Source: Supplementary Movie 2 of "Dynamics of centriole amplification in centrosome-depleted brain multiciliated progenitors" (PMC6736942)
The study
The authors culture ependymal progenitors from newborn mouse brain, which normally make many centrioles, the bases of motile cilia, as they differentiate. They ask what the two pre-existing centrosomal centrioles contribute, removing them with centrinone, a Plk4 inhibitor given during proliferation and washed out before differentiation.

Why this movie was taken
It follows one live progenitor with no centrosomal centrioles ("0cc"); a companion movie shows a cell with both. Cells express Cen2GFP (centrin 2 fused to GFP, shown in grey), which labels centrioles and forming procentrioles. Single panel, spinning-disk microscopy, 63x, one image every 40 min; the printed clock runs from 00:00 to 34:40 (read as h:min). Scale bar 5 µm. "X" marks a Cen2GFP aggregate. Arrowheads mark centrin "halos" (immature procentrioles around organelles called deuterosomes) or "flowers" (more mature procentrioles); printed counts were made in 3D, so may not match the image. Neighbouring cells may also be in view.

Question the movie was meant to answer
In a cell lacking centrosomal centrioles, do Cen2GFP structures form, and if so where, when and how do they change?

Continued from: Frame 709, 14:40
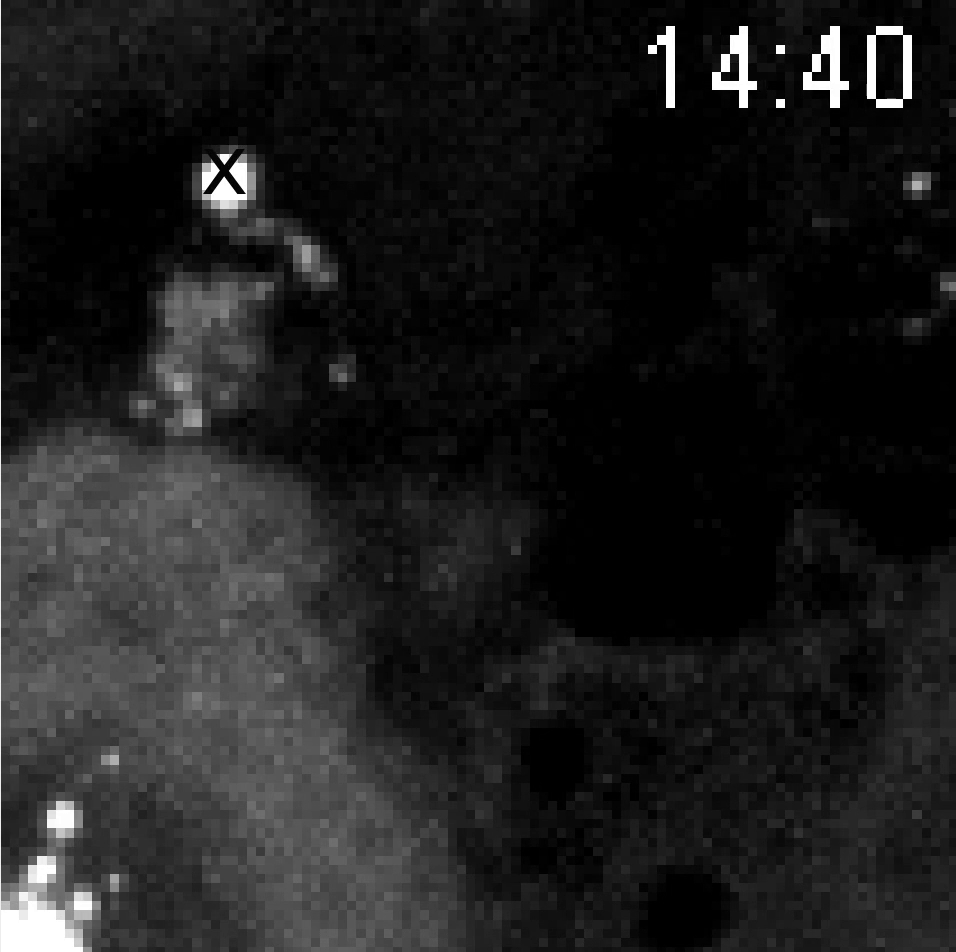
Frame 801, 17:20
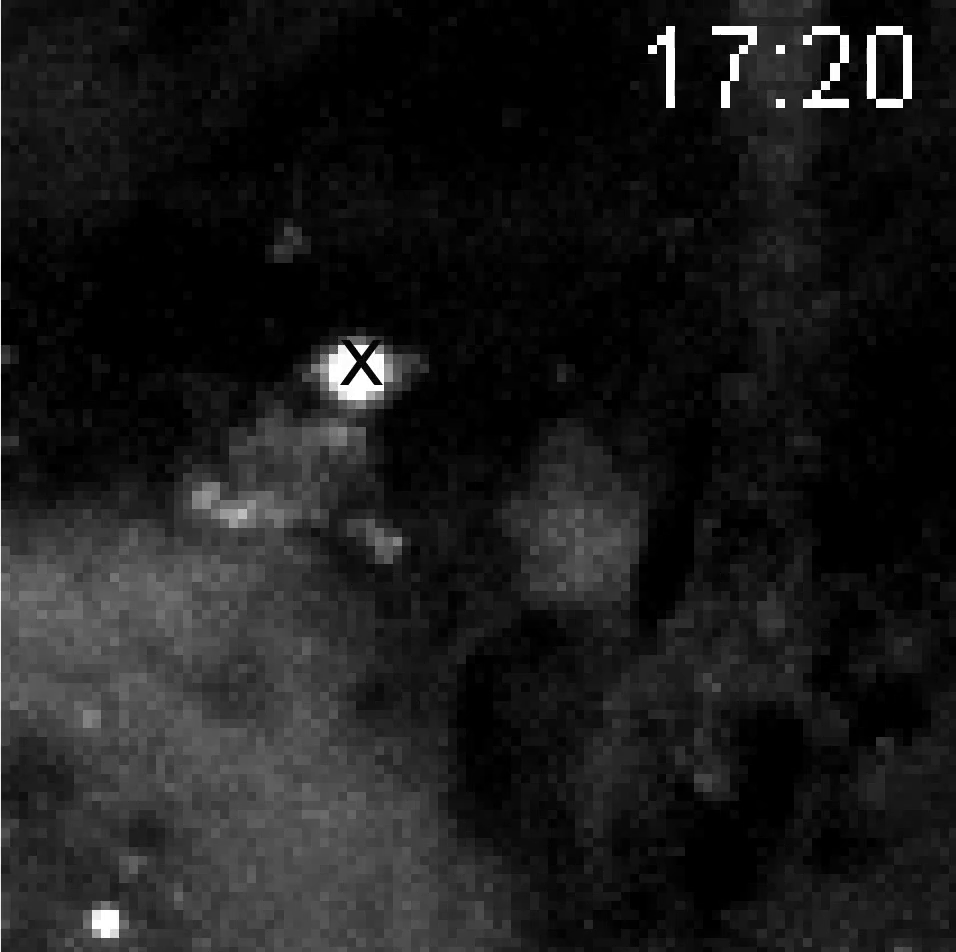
The progenitor still holds its centrin pool in one region, while procentriole groups now lie around most of the pool's margin. At 15:20 the pool is rounded and grainy, with two clear foci beside it, so the sparser lateral group at 14:40 did reflect turning or focus more than lost procentrioles. By 16:00, and still at 16:40, small foci flank the pool on several sides. This fits deuterosomes being loaded with procentrioles in or near the pool and then sitting at its edge, though none is seen leaving.

By 17:20 the pool is flatter and somewhat dimmer, with a row of bright grains along the side facing the adjoining brighter body and a separate pair nearby. Material may be passing from pool to procentrioles, but reorientation could look the same. No halos or flowers are marked, so maturation remains unshown.

The pool, aggregate and edge of the brighter body shift together, consistent with the cell layer moving as a whole. The large body that sweeps past at 16:00 to 16:40, with its bright spot, is probably a motile neighbour.

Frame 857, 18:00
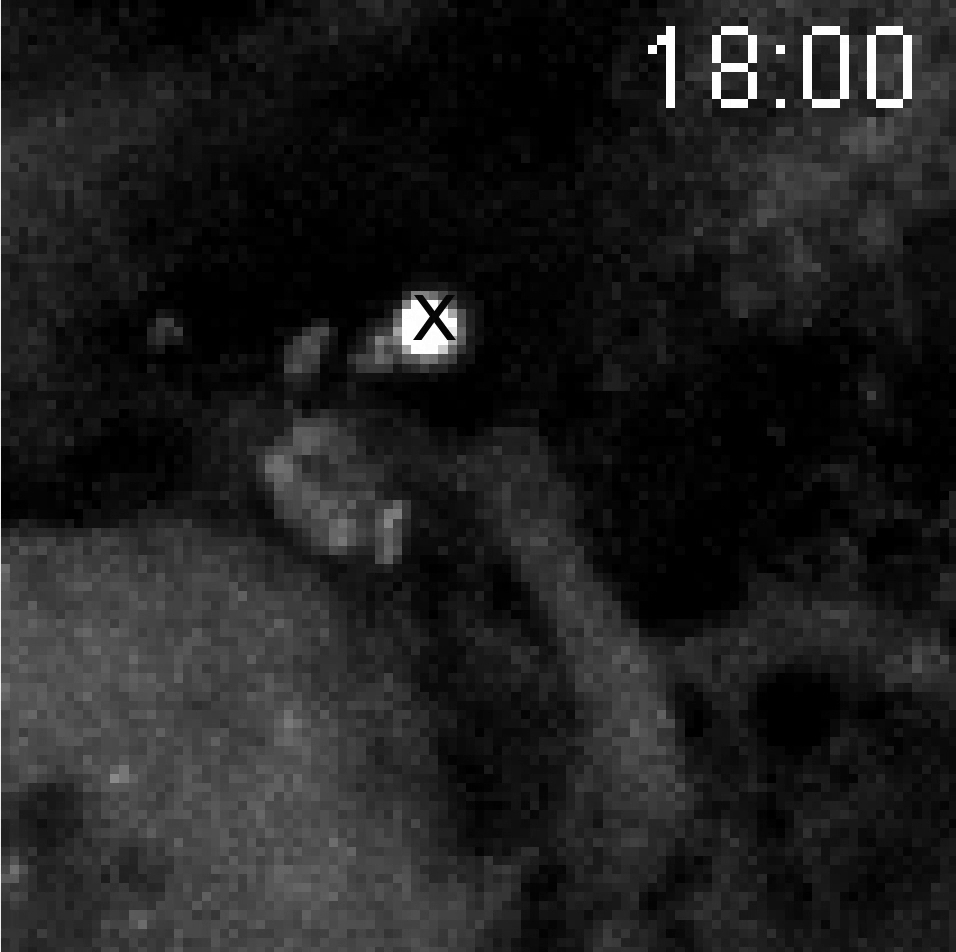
The progenitor has gathered its centrin pool back into a compact body, so the flattening and dimming at 17:20 were probably a change of shape or orientation rather than material draining into procentrioles. The pool is now rounded, with a brighter, grainy rim around a small dark gap, much as at 12:40. The gap could be the centre of a large deuterosome or simply space between grains, and no halo is marked.

Procentriole material remains separate around this pool: a short, rod-like focus sits against its side, where the pair was, and elongated foci lie between it and the aggregate. These may be procentriole groups seen edge-on. A fainter, ring-like focus farther out resembles a small halo, but is also unmarked.

The aggregate now lies about half again as far from the pool, so it is not rigidly attached to it. The pool remains a single confined body after 18 hours, suggesting local retention without centrosomal centrioles. Maturation is still not shown.

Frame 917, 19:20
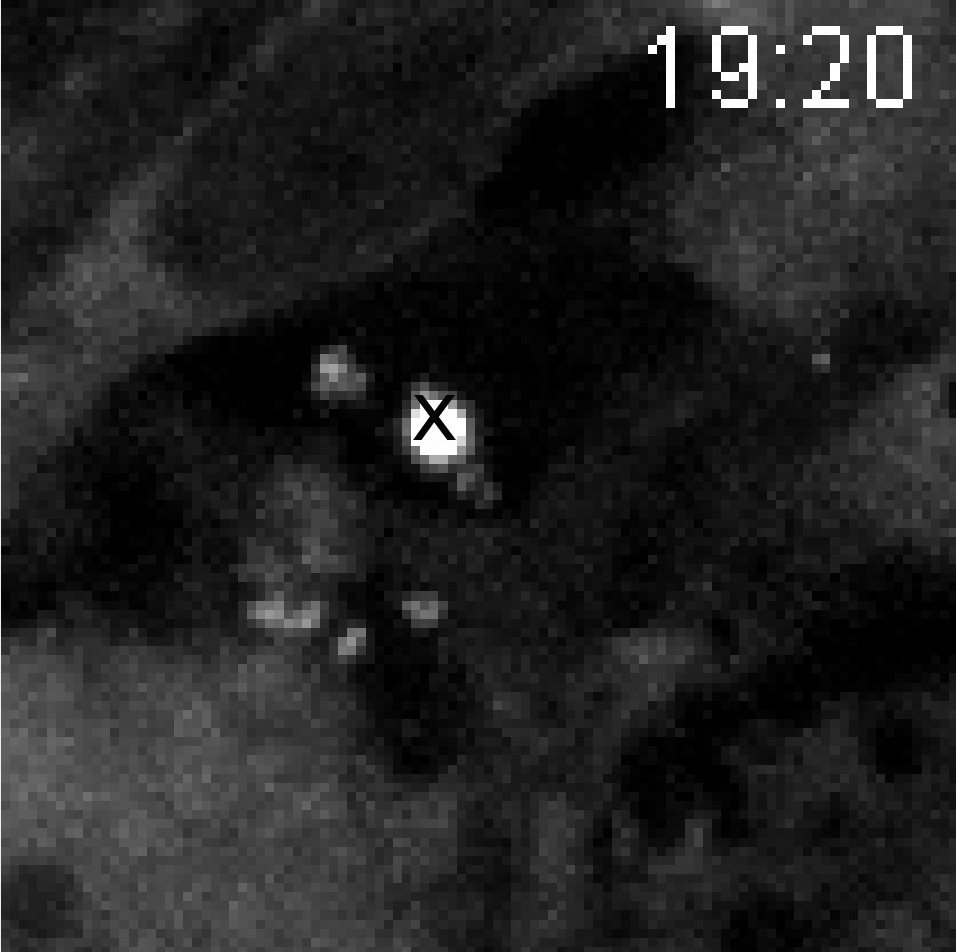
The progenitor's procentriole material is separating into compact groups around a dimmer centrin pool, the clearest contrast so far between the two. At 18:40 the pool opens into an irregular mesh, with a bright bar of grains along the side facing the adjoining brighter body and a faint arc of foci reaching toward the aggregate. By 19:20 the pool is a diffuse haze, about a third dimmer than at 18:00, while distinct foci lie along that same side: a short curved row, a single grain and a separate small group. A brighter clump also sits on the opposite side.

This would fit deuterosomes loaded with procentrioles leaving the pool as centrin becomes concentrated in them, but tilting or a focus change could dim the pool too, and it has recovered from such dimming before. The dark gap at 18:00 has not lasted, so it was more likely space between grains than a large deuterosome.

Pool, aggregate and the edge of the brighter body shift together, consistent with the cell layer moving as a whole. No halos or flowers are marked, so maturation remains unshown.

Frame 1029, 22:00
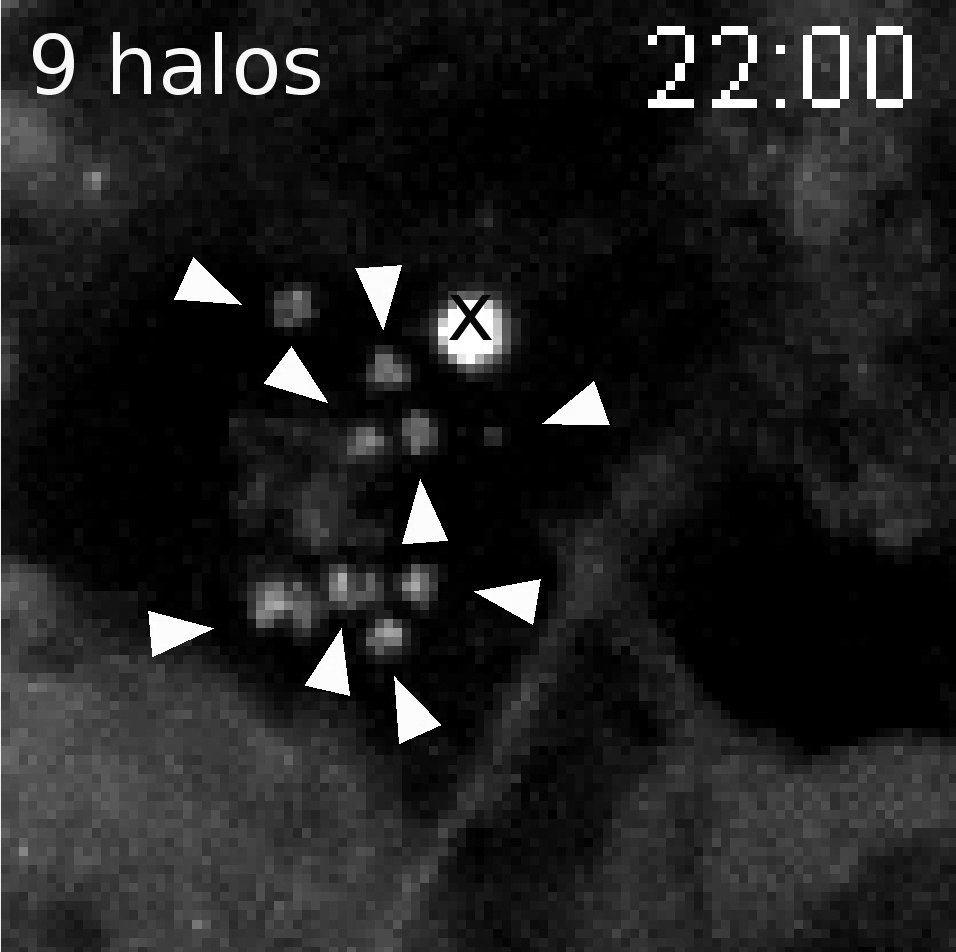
The progenitor is adding procentriole groups faster, while its centrin pool thins out. Marked halos rise from six at 20:00 to eight at 21:20 and nine at 22:00, three more in two hours, after only one more between the 12:40 and 20:00 counts. Amplification without the centrosomal pair is therefore still under way, and probably speeding up.

The halos ring the pool, gathering on the side facing the adjoining brighter body and on the side facing the aggregate. The pool regains a rounded shape at 20:00, becomes a mesh with a bright grain at one end at 20:40, then fades to faint fragments by 22:00, at roughly half its 20:00 brightness. The halos stay in view and the brighter body keeps its brightness, so transfer of centrin or deuterosome material into procentriole groups is now more plausible than before. Depth changes could still contribute, as the pool has recovered from dimming before. With the pool this thin, no lasting bright pair of foci stands out inside it, as a hidden centrosomal pair should, which supports its absence.

One newly marked halo is only a faint dot, possibly young or out of focus. No flowers are marked, so the procentrioles still appear immature.

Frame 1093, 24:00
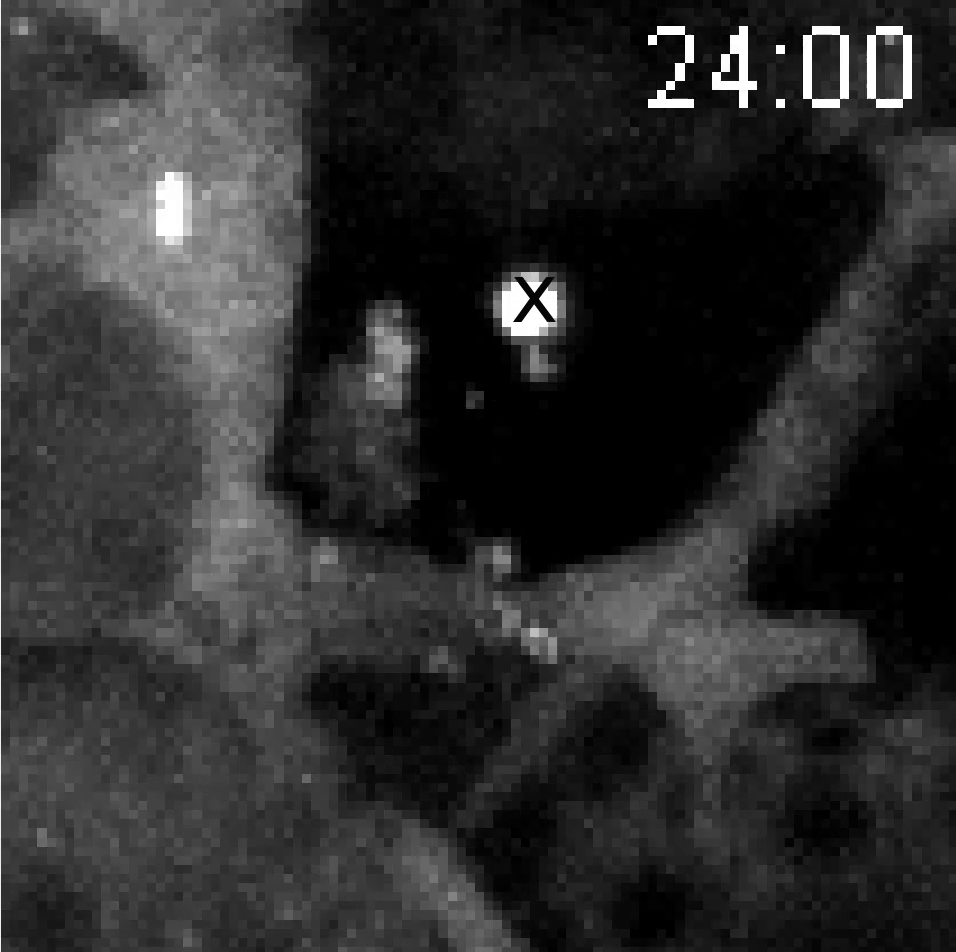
The progenitor keeps its procentriole groups but spreads them more widely, and its centrin pool turns out not to be spent. At 22:40 a bright neighbour hides the pool and most of the halos on that side. Its own intense Cen2GFP spot travels away with it, so I would not assign that spot to this cell. Once it uncovers the pool, the pool is back at 23:20 as a faint rounded haze, and by 24:00 it carries a bright elongated clump at one end. The near-disappearance at 22:00 therefore owed much to depth or shape, which weakens my case for centrin transfer into procentrioles.

On the side away from the aggregate, foci that sat close together at 22:00 now form a looser, wider set, farther from the pool. Deuterosomes could be moving outward, or the cell could be flattening as the neighbour pushes past. An arm of that neighbour reaches between the pool and the adjoining brighter body, as expected if that body is a separate cell. The clump may be halos crowded together or overlapping in projection. A faint dot persists near where the weakest halo was marked, favouring a real structure over noise. No flowers are marked, so maturation remains unshown.

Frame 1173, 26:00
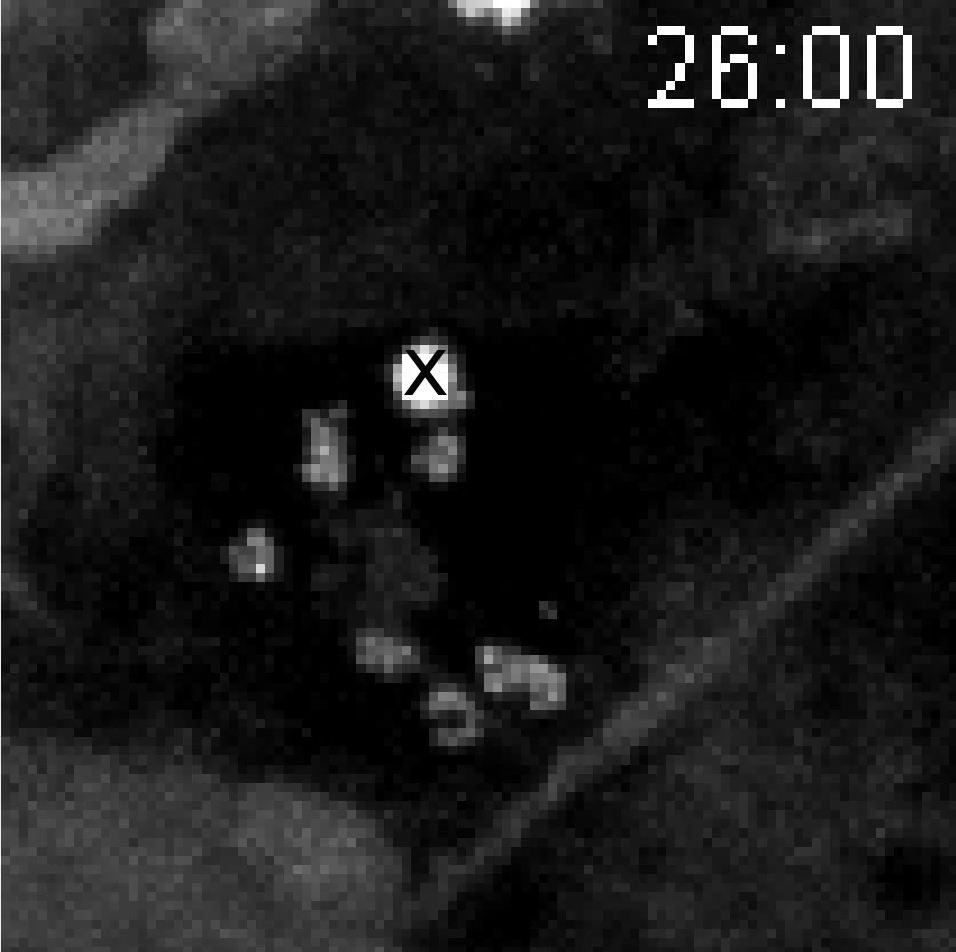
The progenitor's procentriole groups are growing into clear rings, the strongest sign so far that each deuterosome is surrounded by a full set of procentrioles, although no centrosomal pair should be present. By 24:40 the small foci beyond the pool are sharp rings with dark centres. They persist at 25:20, and by 26:00 about seven groups are visible, several broader, brighter and more beaded. The neighbour's withdrawal makes them clearer, but it does not readily explain their coarser texture. This could be procentrioles elongating and loading centrin, on the way from halo to flower; none is marked, so I would not call that transition yet.

The pool meanwhile fades to a faint haze between sharply focused groups, which revives the case for transfer of its material into procentrioles. The groups are widest at 24:40, about 3.6 µm from their common centre, and fall back to about 3.1 µm by 26:00, close to the 22:00 value, once the neighbour has gone. Much of the earlier spread was therefore probably squeezing. In related brain progenitors, loaded deuterosomes leave the pool for the nuclear surface late in amplification (PMC13142301); the groups now partly encircle the pool, but no nucleus is marked to show this here. The adjoining brighter body has receded to about 6 µm from the pool while the groups stay together, so it is not what holds them. The clump seen at 24:00 merges visually with the aggregate at 25:20, then separate groups appear there by 26:00, supporting crowding or overlap.

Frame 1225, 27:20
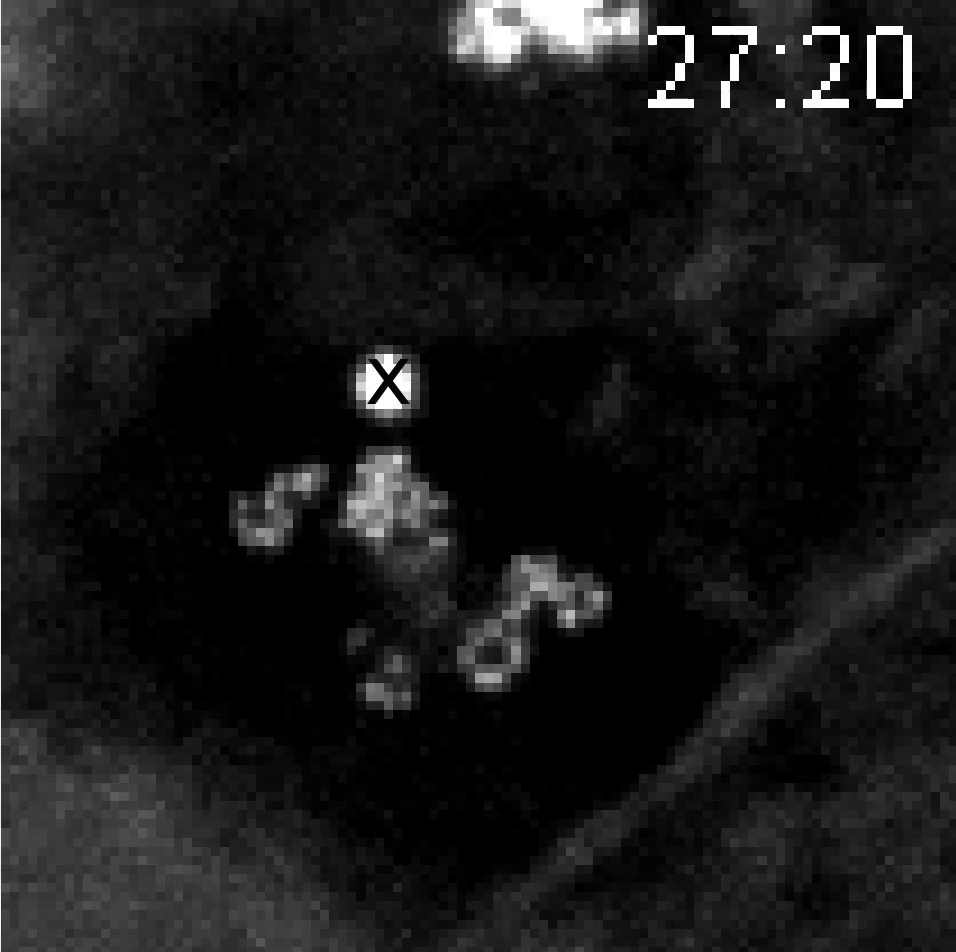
The progenitor has switched from making procentriole groups to growing the ones it has: at 26:40 the cell is labelled as entering G-phase, the growth phase, with nine flowers marked. Nine halos were counted at 22:00, so the groups seem to have matured together rather than one by one, and the beading at 26:00 was probably the start of this transition. In normal progenitors, Cdk1-dependent, mitosis-like signalling helps drive this step; a cell-wide signal of that kind would explain the synchrony without centrosomal centrioles, but it is not measured here.

By 27:20 the flowers are brighter, more beaded rings, the clearest with a wide dark centre, as expected if procentrioles elongate and load centrin around each deuterosome. They still appear attached in groups, so release has not begun. Several flowers crowd into a bright mass near the aggregate, probably overlapping in projection. The pool persists as a faint haze, so maturation does not require its complete disappearance.

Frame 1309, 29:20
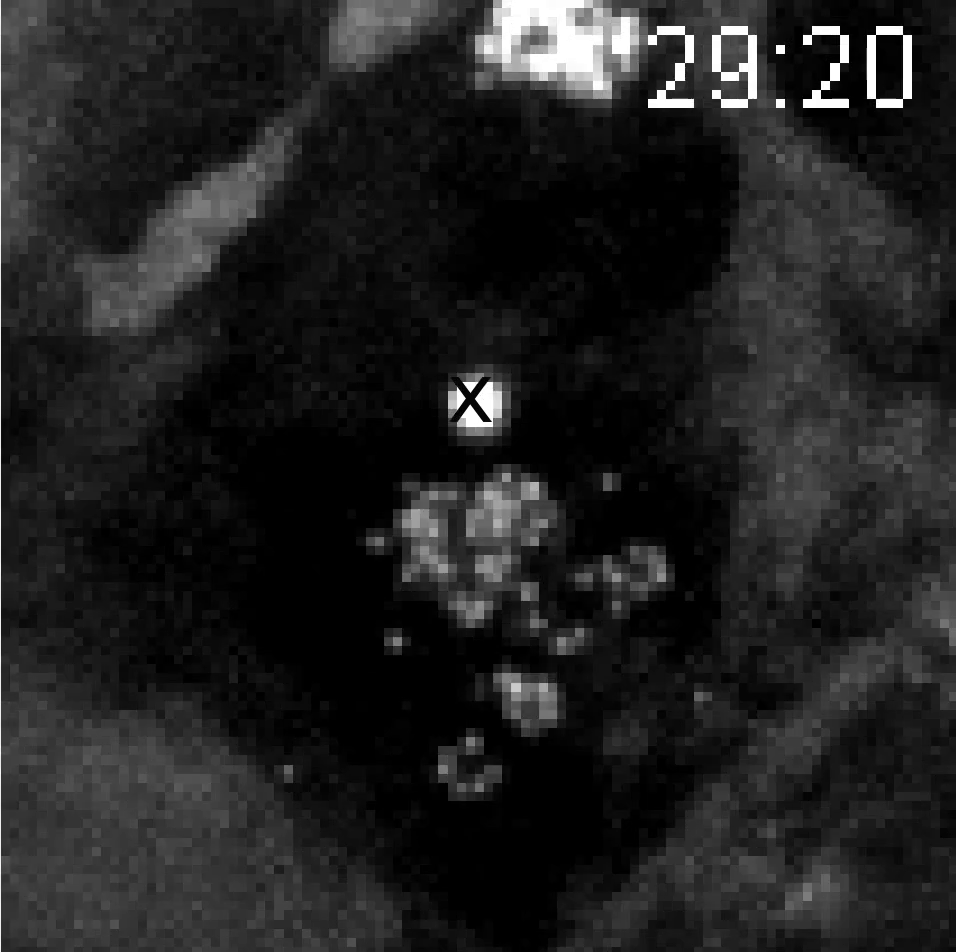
The progenitor has begun releasing its new centrioles: it is labelled as entering D-phase, the disengagement phase, at 28:40, only two hours after growth phase was marked and after more than 26 hours of amplification. At 28:00 the flowers are still mostly intact rings, with a few grains at their edges. By 28:40 several have irregular outlines with dots beside them, and by 29:20 most have loosened into clumps of separate points, with single foci scattered well away from any flower. These are probably individual centrioles detached from deuterosomes.

Several groups loosen within the same 80 minutes, again favouring a cell-wide trigger. In normal progenitors, Plk1 and APC/C, which also drive mitotic exit, promote this release; neither is measured here. Release is incomplete, since one beaded, open ring and some compact clumps remain.

The pool's haze, still faint at 28:00, is no longer distinguishable by 29:20, which fits its being used up or dispersed, though crowded centrioles could mask it.

